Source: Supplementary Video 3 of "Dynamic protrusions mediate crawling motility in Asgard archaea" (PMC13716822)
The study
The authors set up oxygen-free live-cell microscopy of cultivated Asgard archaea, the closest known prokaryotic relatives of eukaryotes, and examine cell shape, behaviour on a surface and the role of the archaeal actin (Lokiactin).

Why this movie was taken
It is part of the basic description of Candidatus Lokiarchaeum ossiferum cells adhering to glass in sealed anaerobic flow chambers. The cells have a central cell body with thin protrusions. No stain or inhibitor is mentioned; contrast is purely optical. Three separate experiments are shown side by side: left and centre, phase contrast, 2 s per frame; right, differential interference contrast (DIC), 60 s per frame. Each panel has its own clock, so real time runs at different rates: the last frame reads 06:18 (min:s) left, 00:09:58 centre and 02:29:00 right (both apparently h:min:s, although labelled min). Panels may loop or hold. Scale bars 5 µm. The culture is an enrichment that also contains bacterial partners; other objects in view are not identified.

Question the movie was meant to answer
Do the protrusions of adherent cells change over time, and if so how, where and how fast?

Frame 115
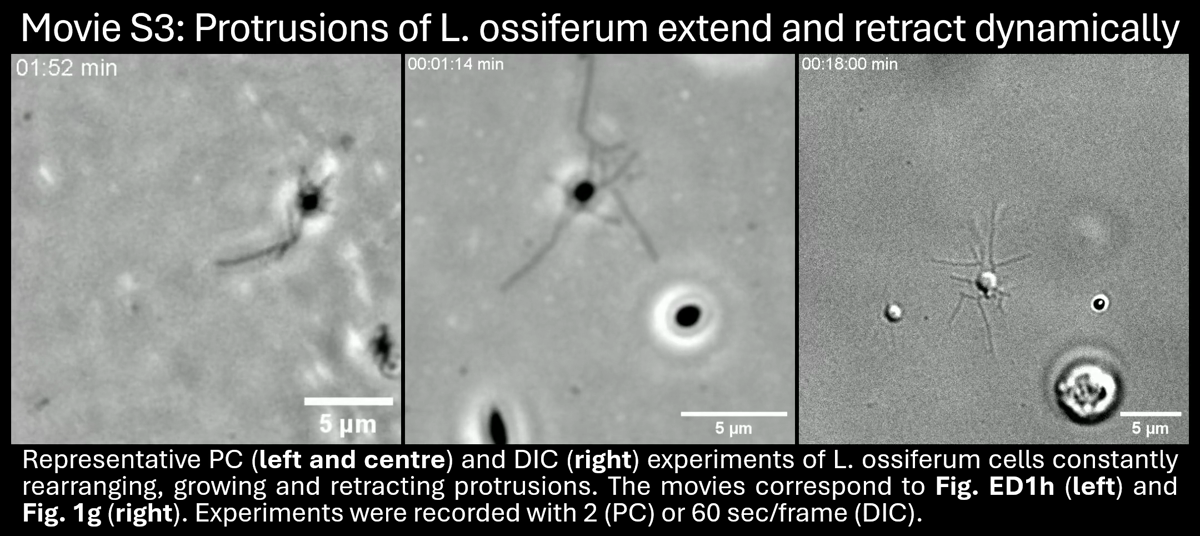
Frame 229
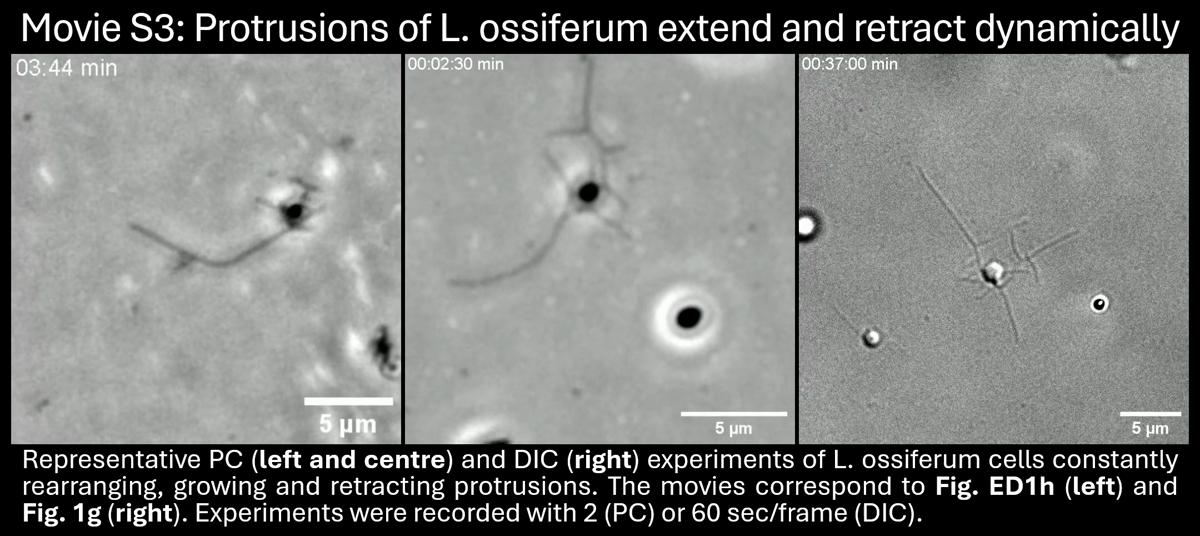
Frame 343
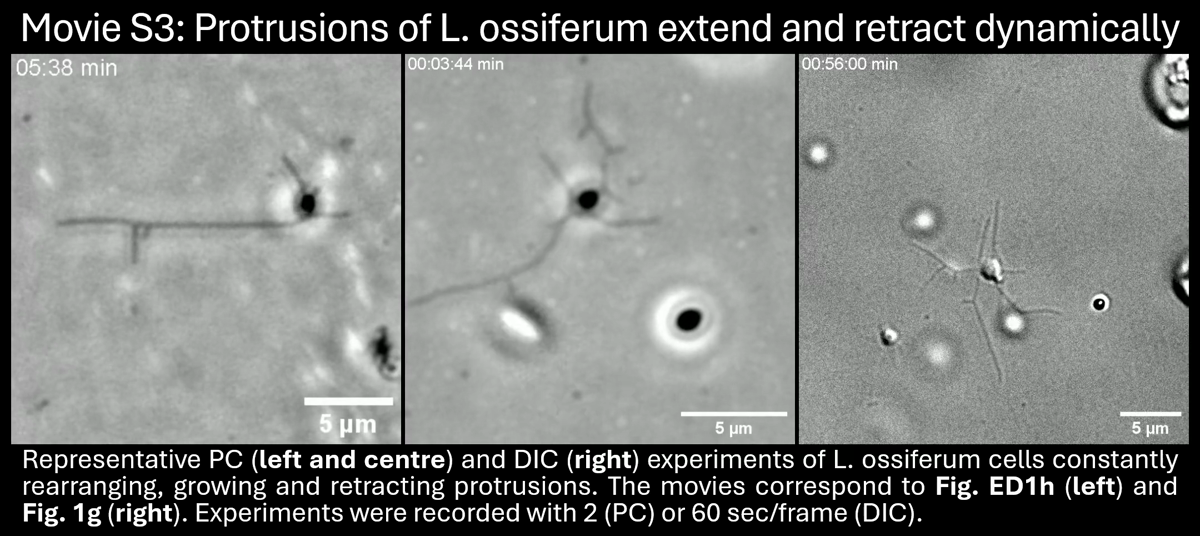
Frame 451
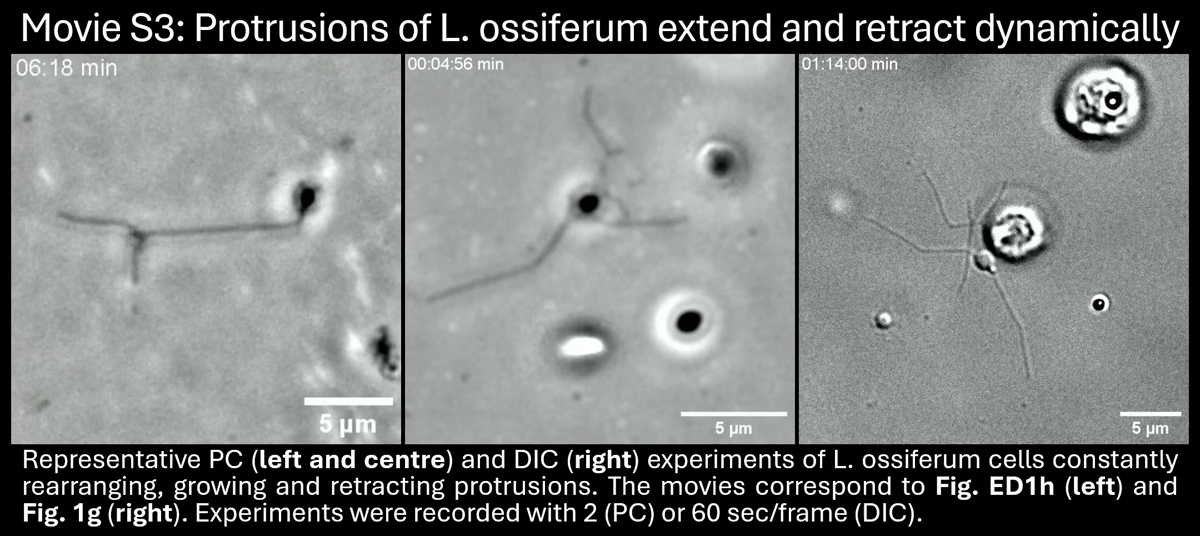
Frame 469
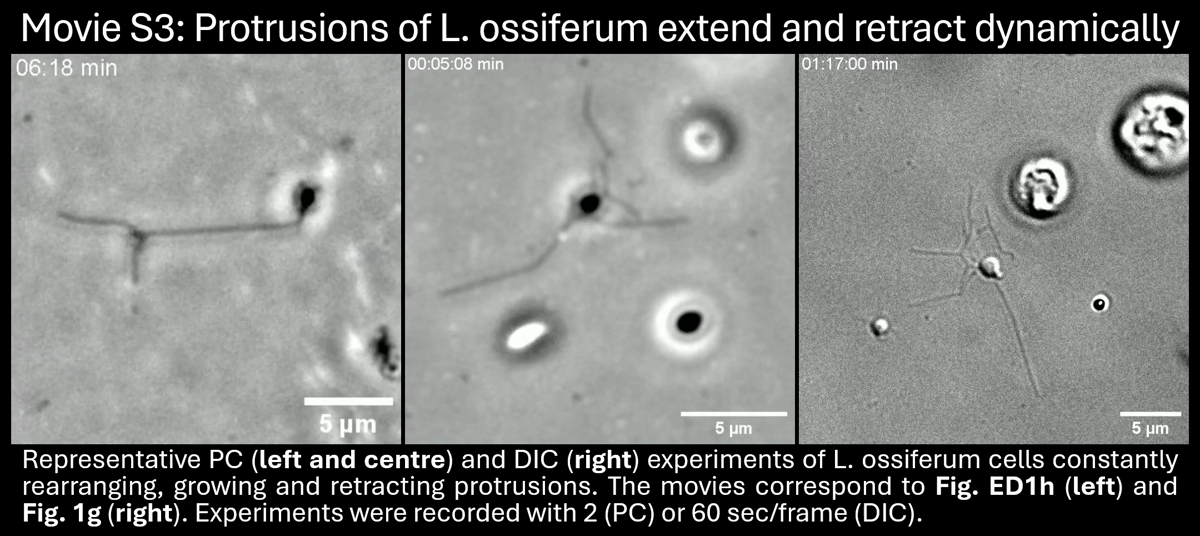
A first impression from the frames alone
Spurs first travel outward with the shaft, then are replaced by new ones farther out, keeping one spur a few µm behind the tip. Seen: an early spur moves about 3.5 µm outward as the arm lengthens. Near 04:22 and 04:52 new spurs sprout farther out while older ones fold back and vanish. Established: filopodia of many eukaryotes add actin at the tip. A mark that advances with the shaft would instead suggest feeding from the base, or two processes sliding along each other. The spacing behind the tip suggests (inference) a branching zone that follows the tip. Either would say something new about how an Asgard protrusion is built.

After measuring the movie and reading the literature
Side branches shift along a growing archaeal arm
In the two Asgard cells measured, the root of a small side branch rested on the glass and then jumped about 1 µm toward the arm tip faster than the tip itself was growing (one jump per cell), so side branches cannot be read as fixed marks that show where the arm is being built.

What cannot be said comes first. I found no mark on the arm itself, so where the arm is built, at base or tip, stays open. Shaft texture was tried and was not diagnostic: in the first minute it matched the tip frame better, as base feeding predicts, but a control line beside the arm did so too. The figures of the paper could not be opened.

The left cell extends one arm to about 15 µm, with short side branches (spurs) that mostly swing freely. I located their roots in the glass frame; drift is below 0.3 px.

The first reader's description largely holds for this one arm. A spur travels 3.2 µm outward in 62 s at tip speed. Near 3:46, 4:22 and 4:52 new spurs appear 2.7-3.7 µm behind the tip and older ones tilt back. The outermost spur stays 3.85 ± 0.59 µm behind the tip.

But the roots do not behave alike. Of 8 tracked intervals with an advancing tip, the root moves with the tip in 2, is held or nearly held on the glass in 4, and is unclear in 2. One of the held roots moves sideways as the arm swings straight. In one hop the same spur shifts 1.1 µm tipward in 6 s, about four times faster than the tip. The centre cell shows one similar hop between two rests. So hops are 2 events in 2 of 2 cells followed closely. Baseward shifts are 2 events in one cell, partly tilt. In 4 other movies no hop was tracked; in S4 two spurs rest on the glass by eye.

The roots are therefore poor marks of shaft movement. Base feeding with roots fixed to the shaft does not fit the held intervals and hops; base feeding as such is not refuted, because a root that can slide may stand still on a moving shaft. I infer mobile roots (about 55%). Sliding branch point, fork of two protrusions, or local slip of the shaft are not separated, and shaft darkness gives no sign of doubling.

A regulated branching zone is weak: P about 0.05, post hoc, without the basal spur; basal spurs arise in both cells, and the centre arm grew long without one.

The nearest paper opened is the source, which reports side arms and tip rates; I found no root motion in its text or the supplement passages read. What remains new is the motion of the roots in two cells. Photobleached marks on labelled Lokiactin and faster frames would decide.

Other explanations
1. Base feeding with roots fixed to the shaft. FOR: A and D. AGAINST: 4 of 8 held intervals, 2 hops. As the whole account about 5%. Base feeding as such is NOT refuted: if roots slide, a held root says nothing about the shaft. Cannot tell.
2. Tip growth, shaft and roots fixed to glass. FOR: held intervals. AGAINST: A, D and the hops. As the whole account about 7%; tip growth with mobile roots remains possible and equally untested.
3. Branching zone that follows the tip. FOR: 4 births at 2.65-5.0 µm (P about 0.05, post hoc, lengths read by hand, and it left out the basal birth at f255); the first centre spur arose about 4 µm behind the tip. AGAINST: basal births in both cells (left f255, centre about f545-553); centre arm spur-free through long growth. About 15%.
4. Glass adhesion spots hold the roots. FOR: discrete rests, fixed bend, spur F ends near a stationary speck. AGAINST: most spurs swing. About 40% as contributor.
5. Local shaft slip (release of an adhesion lets a shaft stretch move). FOR: the arm shifts abruptly once (f285-289). AGAINST: bend stays in place during the left hop. About 20%.
6. Drift, splicing, tracing error: below 3%.

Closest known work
Nearest opened: PMC13716822 (source): same cells, side arms, growth and retraction. Left as new: position and motion of side-arm roots, 2 hops in 2 cells. PMC9834061 (opened, passages): branched L. ossiferum protrusions with an actin cytoskeleton; static. PMC2639383 (opened, passages): dynamic Arp2/3 puncta in filopodia of eukaryotic cells; no moving branch root in the passages read. Abstract openings only: PMC5651867 (Arp2/3 and integrin-β translocate along filopodia, then a second extension starts), PMC8960877 (filopodia twist and buckle), PMC4559444 and PMC8290545 (neuronal branching). Six searches found no sliding branch roots in archaea; the eukaryotic literature was only sampled, so a eukaryotic precedent is possible.

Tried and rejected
Shaft texture as a material mark: in phase A, with early background subtracted, it matches the tip frame (r 0.52 against 0.07 for the glass frame, 20 file frames apart or less), which speaks FOR a shaft moving with the tip; but one flank does so too (0.46 against 0.20), and in f197-225 shaft and flanks both match the glass. Not diagnostic. Without subtraction results differ.
Doubled filament: not supported.
Clustering of births: borderline, post hoc, basal birth excluded.
General tip-following zone: not supported.
My first claim that held roots refute base feeding in later intervals was withdrawn: it assumes roots fixed to the shaft. My first draft also left out interval D (moves with the tip) and the unclear interval C.
Automatic tips failed at first; remaining tip jitter is several px.

